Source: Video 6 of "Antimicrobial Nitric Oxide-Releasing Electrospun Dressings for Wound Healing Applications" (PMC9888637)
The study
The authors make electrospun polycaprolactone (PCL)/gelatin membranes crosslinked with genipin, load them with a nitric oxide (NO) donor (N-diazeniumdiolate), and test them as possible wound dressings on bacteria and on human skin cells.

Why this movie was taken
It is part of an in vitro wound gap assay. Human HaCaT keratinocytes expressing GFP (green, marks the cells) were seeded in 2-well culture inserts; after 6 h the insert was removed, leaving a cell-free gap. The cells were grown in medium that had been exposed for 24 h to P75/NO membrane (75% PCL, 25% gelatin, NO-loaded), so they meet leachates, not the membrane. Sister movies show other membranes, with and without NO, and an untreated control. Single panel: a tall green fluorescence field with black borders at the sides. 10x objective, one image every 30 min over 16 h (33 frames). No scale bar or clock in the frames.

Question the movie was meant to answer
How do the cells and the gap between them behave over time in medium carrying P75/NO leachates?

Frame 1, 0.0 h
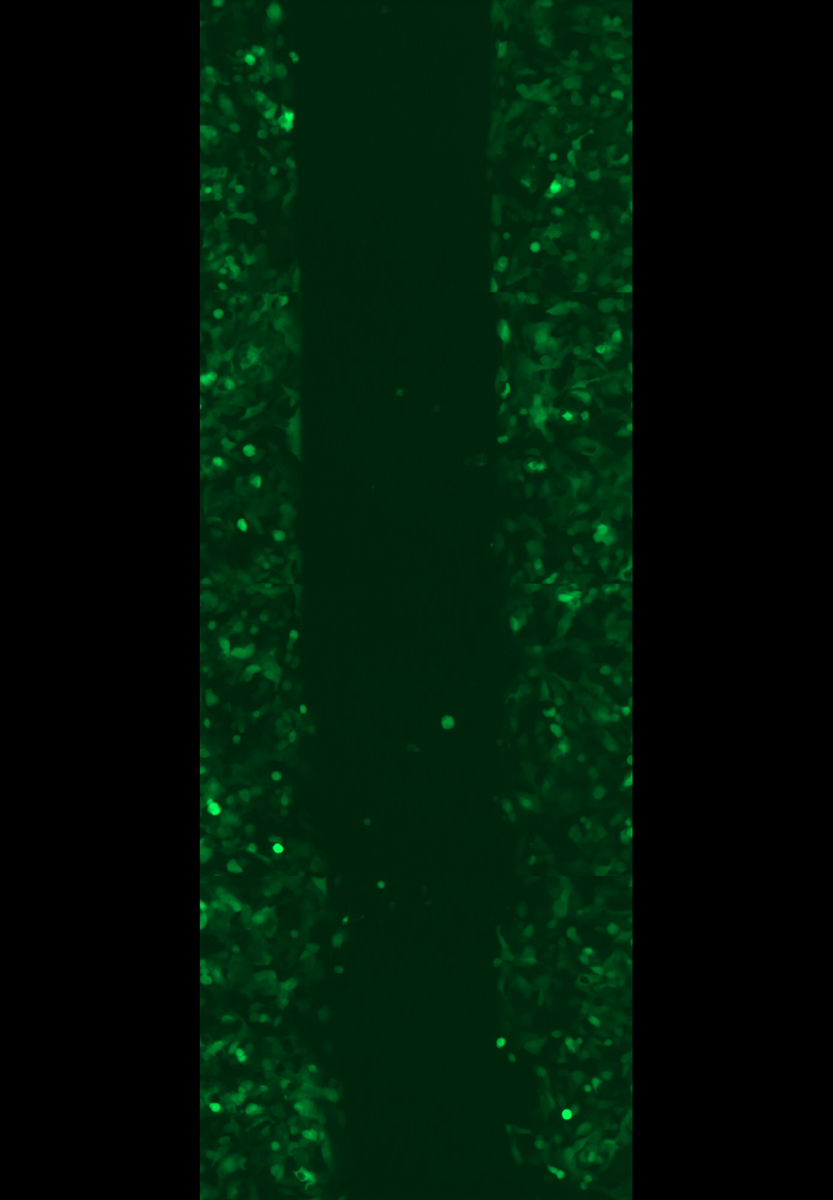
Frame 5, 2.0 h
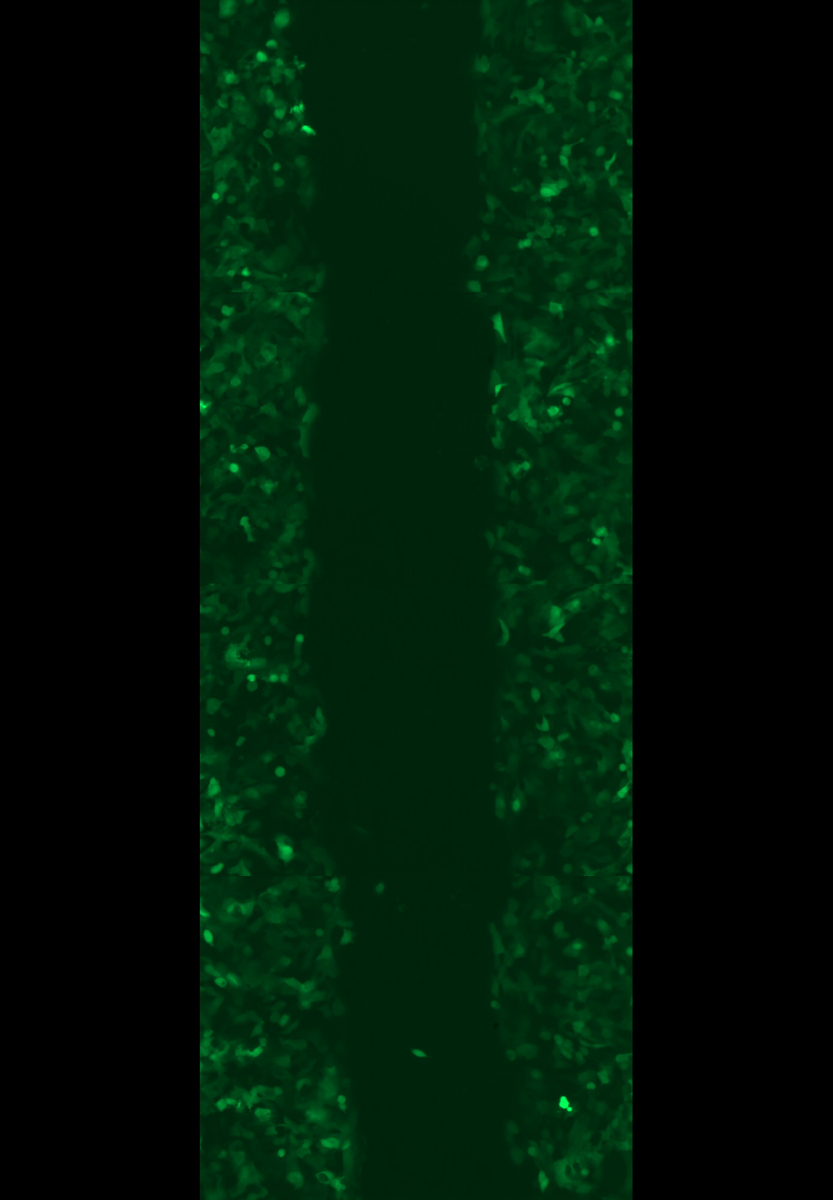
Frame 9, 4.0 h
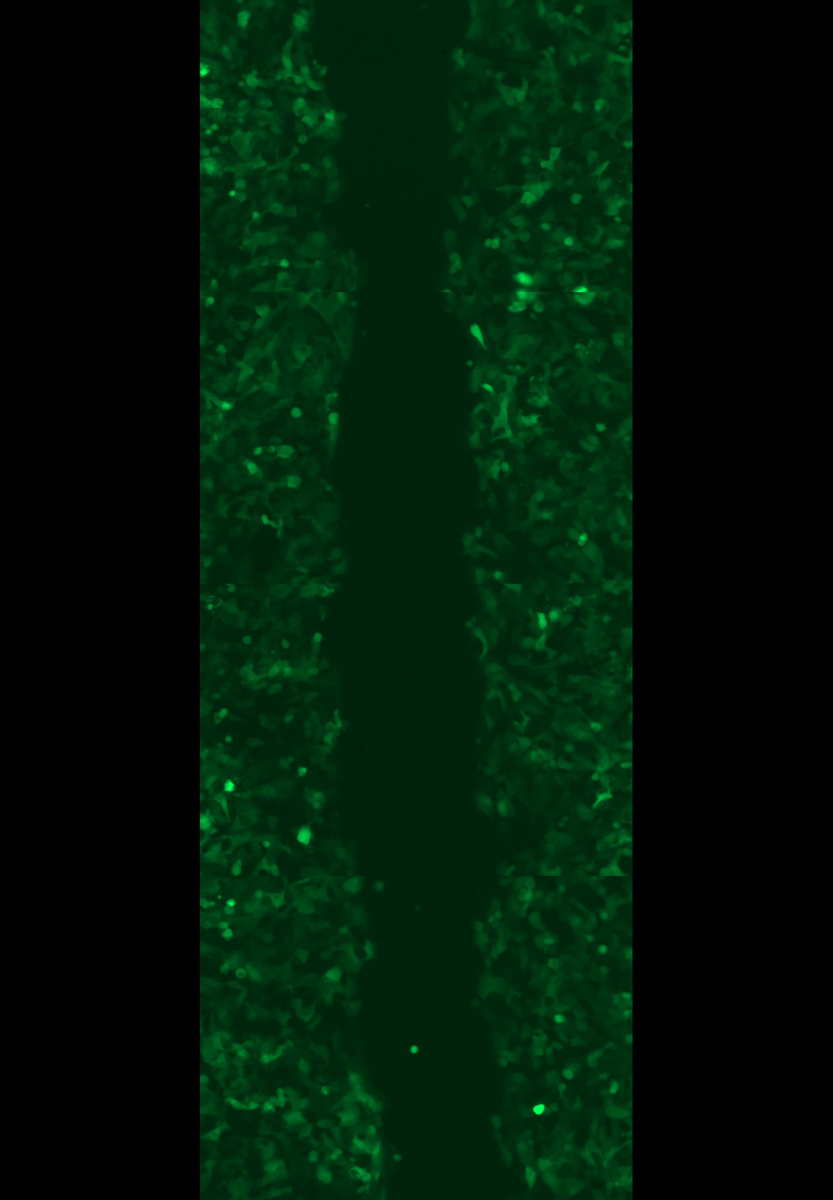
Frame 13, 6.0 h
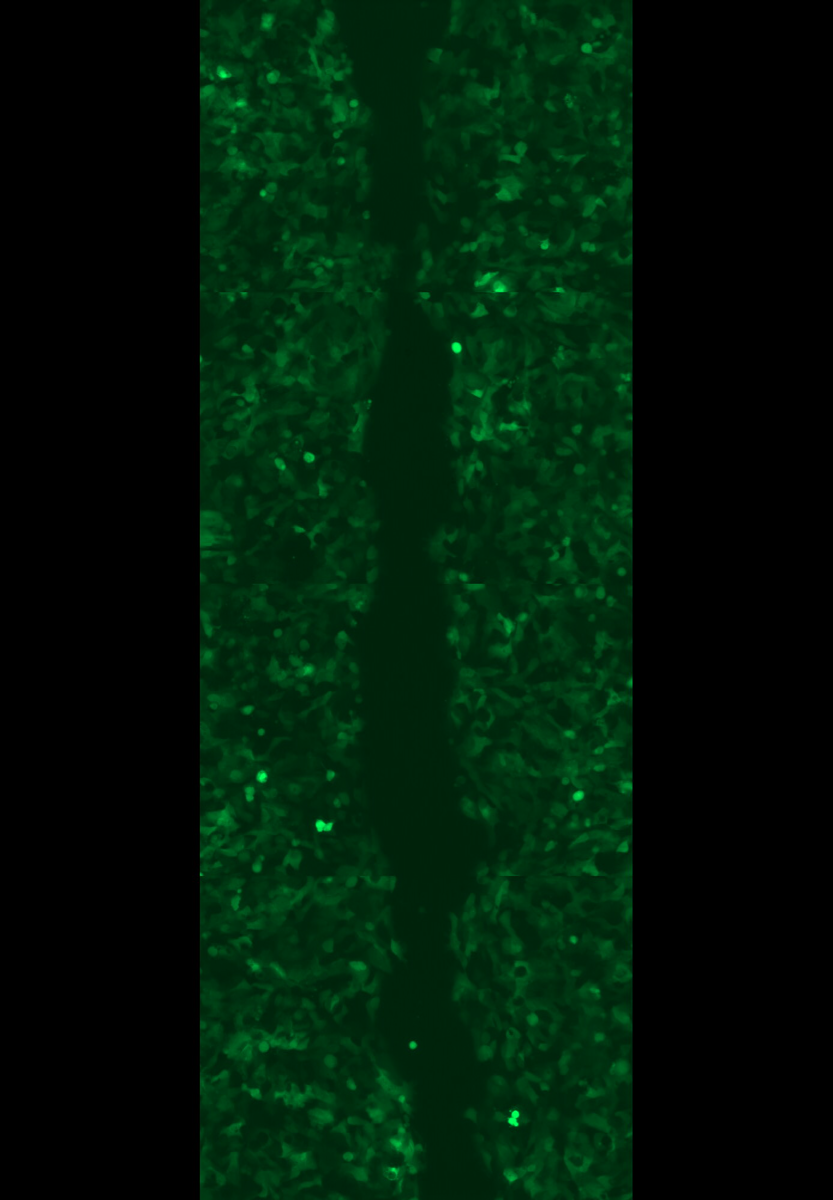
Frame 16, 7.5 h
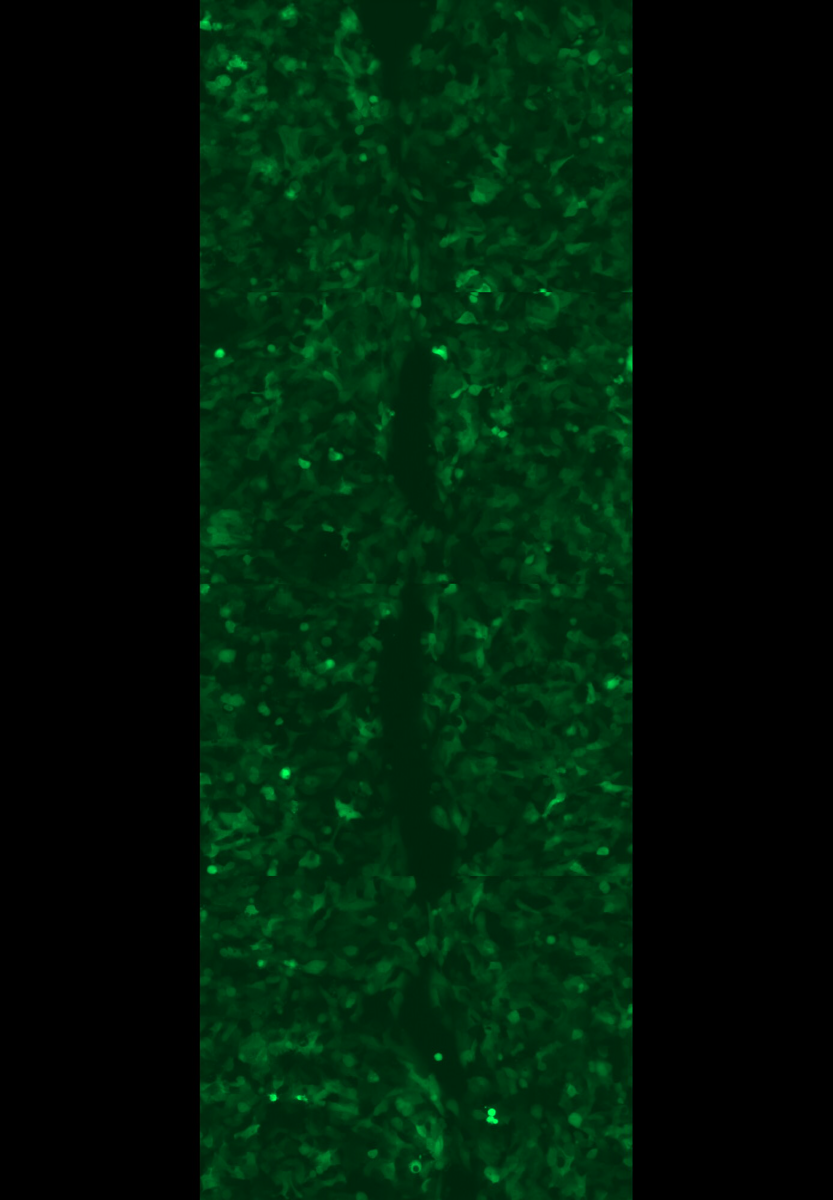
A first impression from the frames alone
One keratinocyte appears to round up twice within about 4.5 h and respread as a single body each time. The contact sheets support one smooth track linking cells the notes described separately. It is round at about 0.5-1.5 h and irregular and spread by 2-3 h. It is round again at about 5-5.5 h, lobed at 6 h, then angular and finally rod-shaped until 16 h. No second daughter is resolved. Two ordinary mitoses so close together are implausible for HaCaT cells (established knowledge). Inference: repeated loss and recovery of adhesion, failed cytokinesis with mitotic slippage, or a stress response in a strong GFP expresser. If common, rounding would overcount division in such assays.

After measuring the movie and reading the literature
Round cell settles, then divides: looks like twice
A bright skin cell that seemed to round up twice and stay single was probably still settling onto the dish the first time and dividing the second time, with two daughters that stayed pressed together and looked like one cell.

What cannot be tested comes first: there is no nuclear or membrane label, so I cannot show that this cell completed division, and its attachment was not filmed.

The first reader linked several snapshots into one very bright keratinocyte that rounds twice in about 4.5 h and respreads as one body. The linking is right: the track holds over 33 of 33 frames with small steps and near-constant signal. The cell is compact at 0-1 h, spread at 2-4.5 h, compact at 5-5.5 h, then angular and finally rod-shaped.

Two parts of the wording fail. The cell is already round in frame 1, so only one rounding is seen. And 30 min after the last round frame it is two lobes, not one respreading body.

The likeliest reading is late spreading followed by one ordinary division. Filming began 6 h after seeding, and bright round cells were present at the start in 6 of 6 movies. By a simple area rule 25 of 47 later enlarged, but that figure includes tracking merges and 21 tracks were lost. Published HaCaT spreading takes about 1 h, so these would be slow cells.

Spread, briefly round, then two lobes is common here: by eye, 12 of 34 other candidates in this movie and 6 of 13 in P25. In P25, one cell repeats the whole course: round, spread, round, two visible sisters that press into one outline within about 2 h. That is 1 of 5 other movies, with later frames of the rest not searched by eye. It occurred without nitric oxide, so nitric oxide is not required; no dose effect was tested. Merging of sisters means a missing second daughter is weak evidence for failed division.

Several measurements weaken this reading. The valley used to detect two lobes also exceeded 0.10 before rounding in 7 of 20 cells, so the target's 0.10 at frame 13 is weak and the call rests on visible shape. The target's valley is near zero for much of frames 14-25, and its area does not double. Start-round cells do not share one fate: of seven in this movie, one goes straight to two lobes, and another flattens, rounds again and does not clearly divide. A further bright cell rounds and later fragments. Repeated rounding without division can therefore occur here, and a binucleate outcome remains possible (about 10%).

The paper reports only gap closure; text, Figure 11 and the supplement contain no single-cell tracking. Mitotic rounding and daughter respreading are well described. This is most likely ordinary behaviour, and rounding alone should not be counted as division.

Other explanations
1) Mitosis with failed or reversed cytokinesis, one binucleate cell: about 10%. For: one outline to 16 h, low valley for hours. Against: real sisters also merge to one outline. Untested without a label.
2) Normal division, but the first round state was something other than attachment (for example transient rounding before filming): about 8%. Cannot be told apart, pre-movie frames do not exist.
3) Repeated adhesion loss or stress, no division: about 6%. For: (449,248) in the same movie rounds a second time without clear division; (347,456) rounds, becomes irregular and fragments by frames 21-22. Against: target lobes within 30 min of the last round frame and survives; the same round-spread-round-split course occurs in P25 without NO (1 cell), so NO is not required. No NO effect was tested statistically.
4) First state a mitosis that slipped, then a second mitosis: about 3%. For: (246,534) shows that a start-round cell may be dividing. Against: target shows no lobes in frames 3-6 (valley 0.00-0.01).
5) Identity swap: about 1%, against steps and signal.
6) Focus, saturation or display artefact: does not explain area and shape change.

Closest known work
Nearest: PMC10104879 (opened by keyword passages): cells reduce matrix adhesion and round for mitosis, integrins strengthen mitotic cell-cell adhesion, and daughters re-adhere and spread. Same: rounding, division, respreading, sisters held together. Differs: largely HeLa force spectroscopy, no gap assay.
PMC6122981 (passages): adhesion loss in G2 before rounding; HeLa/U2OS.
PMC10165398 (passages): interphase rounding after de-adhesion resembles mitotic rounding; supports rival 3 in principle; forced detachment.
PMC6032280 (passages): HaCaT attachment and spreading about 1 h on coated surfaces; this speaks against spreading still going on at 6-9 h except in slow outliers.
PMC6131553 (passages): HaCaT divisions in migrating sheets; no round-twice sequence in passages read.
Left as new: only the anecdote that late spreading plus one division can be misread as two roundings in a gap assay; no mechanism is new. Searches returned no such report, in openly licensed titles and abstracts only.

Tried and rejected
Identity swap and drift. Strict mid-movie round-event search: 20 events, mixed with debris, dying and seam-cut cells, not usable as a rate. Relaxed search: 128 candidates, of which only 48 (35 main, 13 P25) were displayed; classified by eye, unblinded. Valley measure: fails both ways. It drops to 0 in visible sister pairs and exceeds 0.10 before rounding in 7 of 20 cells; an undivided P75 cell gave 0.00-0.10 until its track merged with a neighbour, then 0.17-0.45. It is therefore supporting evidence only. First track of (347,456) used swapped coordinates, redone in a check. My earlier word 'decisive' for the single P25 comparison is withdrawn.

